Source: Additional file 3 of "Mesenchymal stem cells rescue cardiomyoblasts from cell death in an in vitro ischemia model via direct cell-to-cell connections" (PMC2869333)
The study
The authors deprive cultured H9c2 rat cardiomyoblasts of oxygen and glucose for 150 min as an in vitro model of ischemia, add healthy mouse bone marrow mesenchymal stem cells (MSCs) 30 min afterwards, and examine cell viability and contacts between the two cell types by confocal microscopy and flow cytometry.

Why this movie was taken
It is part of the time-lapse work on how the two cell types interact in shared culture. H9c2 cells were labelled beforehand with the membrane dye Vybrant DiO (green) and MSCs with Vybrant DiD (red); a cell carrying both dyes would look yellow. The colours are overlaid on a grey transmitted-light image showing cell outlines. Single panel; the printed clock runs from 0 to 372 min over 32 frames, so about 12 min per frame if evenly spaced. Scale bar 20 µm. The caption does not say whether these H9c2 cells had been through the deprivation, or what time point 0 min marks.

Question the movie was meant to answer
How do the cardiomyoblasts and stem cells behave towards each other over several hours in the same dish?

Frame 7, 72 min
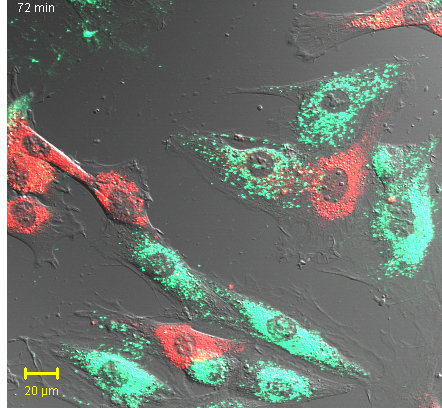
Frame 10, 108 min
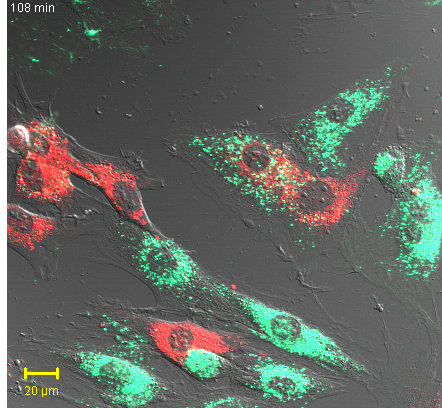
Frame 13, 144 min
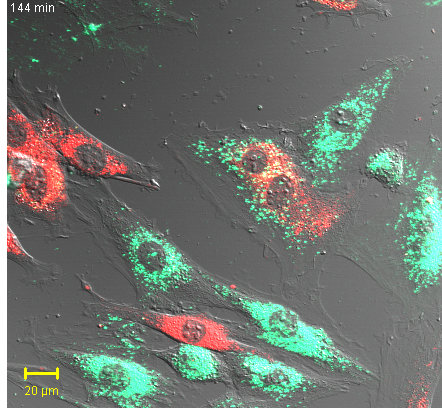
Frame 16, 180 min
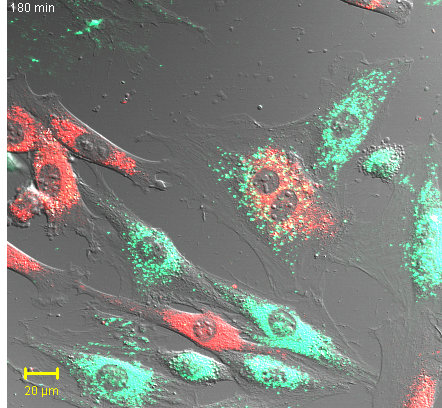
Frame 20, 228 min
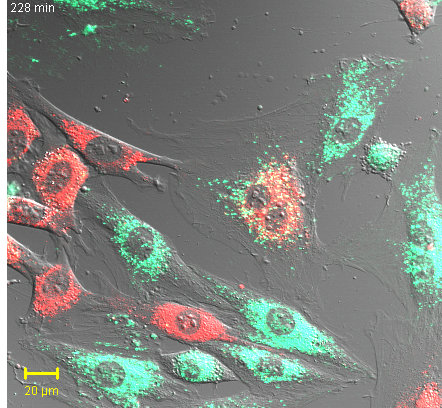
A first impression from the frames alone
Live MSC–H9c2 merger giving a lasting binucleate hybrid. Frames: DiD vesicles cross at 60-72 min and surround the H9c2 nucleus by 96 min. DiO and mixed spots reach the MSC side by 108 min. Two nuclei then share one outline until 372 min, moving together without separating. Knowledge: MSC fusion with muscle-lineage cells is usually inferred from end-point double labelling, which cannot exclude debris uptake. Inference: a followed sequence of contact, dye exchange, nuclear approach and persistence is much stronger evidence. It happened once, although the same MSC also touched the upper and binucleate H9c2 cells, so partner choice or a local trigger is unexplained. A wide stable bridge or close overlap is not fully excluded.

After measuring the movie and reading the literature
A stem cell merges with a heart-muscle-line cell
In one event, a red stem cell and a green heart-muscle-line cell mix their dyes over about two hours, bring their nuclei together and stay as one two-nucleus cell; this is the fusion that the source paper itself presents.

A red mouse MSC lies wedged among green H9c2 cells. The first reader proposed that it merges with the elongated H9c2 cell beside it into a lasting binucleate hybrid. The decisive tests, soluble markers and a membrane label in z-stacks, do not exist for this movie, and there is one event. Within those limits the pixels support fusion, and the authors show this video for exactly that reason.

I measured dye in the half-ring around each nucleus facing away from the partner, where border overlap contributes little. Red behind the H9c2 nucleus was zero until 60 min, then 4% of the area at 72 min, 19% at 96 min and 31% at 144 min. Green behind the MSC nucleus stayed at or below 1% until 96 min and reached 13% at 132 min. Shifting the nuclei and thresholds changes the sizes but not the onsets. Late red values are partly confounded by a second MSC arriving on that side, so I do not rely on them. The nuclei closed from 43 µm at 96 min to 16 µm at 192 min, mostly by movement of the MSC nucleus, and stayed 14-19 µm apart to the end. By eye, the edge between the cells disappears at about 72-84 min, whereas the later MSC keeps a clear border with the hybrid.

Of three contact pairs measured, one shows this. A small H9c2 cell and another MSC overlap with yellow at the overlap, then part with no red behind the H9c2 nucleus. A second pair in contact from frame 22 shows no transfer either. A bridge as wide as a nucleus is not formally excluded; I put full fusion at about 90%. Why this pair fused is untested.

No second clean fusion can be followed elsewhere: S1 lacks MSCs, S2 shows contacts and a nanotube, S4 is too crowded to count as a negative.

The source paper reports the event. The caption names fusion; Figure 5 shows these two cells with arrows, from 144 min earlier; the text gives about 4 h, fusion without deprivation, few unquestionable cases, and discusses partial fusion and debris. The other figures add nothing on its timing. Later work with soluble markers filmed and genetically proved MSC-cardiomyocyte fusion.

The unreported details, later green spread and a mobile MSC nucleus, come from one event and dyes of unequal visibility. The finding is real, correctly read, and already the stated point of this video.

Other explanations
1. Overlap without fusion (about 0.04): overlap gives transient yellow in the bottom pair, but this disappears on separation and red never reaches the far side; the candidate does not separate in over 240 min.
2. Wide stable bridge or partial fusion (about 0.05): the paper favours this for most double-labelled cells. Here the MSC nucleus moves into the H9c2 body and a common outline forms, so a bridge would have to be about as wide as a nucleus. Not formally excluded.
3. Engulfment or debris uptake (<0.01): the MSC is intact and spread during exchange and its nucleus with nucleoli persists.
4. Leaked or vesicle-borne dye (<0.01): the 2 other measured contact pairs did not exchange dye.
5. A binucleate H9c2 cell mistaken for a hybrid (<0.01): a binucleate green cell lies nearby, but these two nuclei are tracked from separate, differently coloured cells.

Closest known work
PMC2869333 (source, opened): same movie, same conclusion; nothing substantive is left as new, only the unreported timings of one event.
PMC4498233 (nearest other paper, passages opened): human MSC-neonatal rat cardiomyocyte fusion by time-lapse, soluble gCaMP3 and mCherry exchanged within about 5 min, contour change over about 1 h, multinucleate heterokaryons, Cre-lox proof. Same kind of event, better markers and counted; different cells.
PMC3572044 (passages opened): rat MSC-cardiomyocyte pairs with DiI/DiO on chips, fusion as one defined contact mode.
PMC4800419 and PMC3369562 (openings only): MSC-cardiomyocyte hybrids, sequencing and induced fusion.
PMC2788420 (opening only): non-muscle nuclei bind centrosome proteins after fusion with myoblasts; a lead for the nuclear approach, not tested.

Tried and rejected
Overlap yellow, tested with 2 other contact pairs: rejected as the explanation. Sensitivity to nucleus position, threshold and ring size: onset unchanged, magnitudes vary about twofold or more. Late red values behind the H9c2 nucleus: dropped because of the second MSC. Drift, repeated frames, brightness: not the cause. Blue channel as transmitted-light view: edge lost by about frame 7-8, but DiO bleeds into blue, so only supportive. Second fusion in S2 and S4: none readable. Searches on nuclear centration after fusion: no directly matching paper.

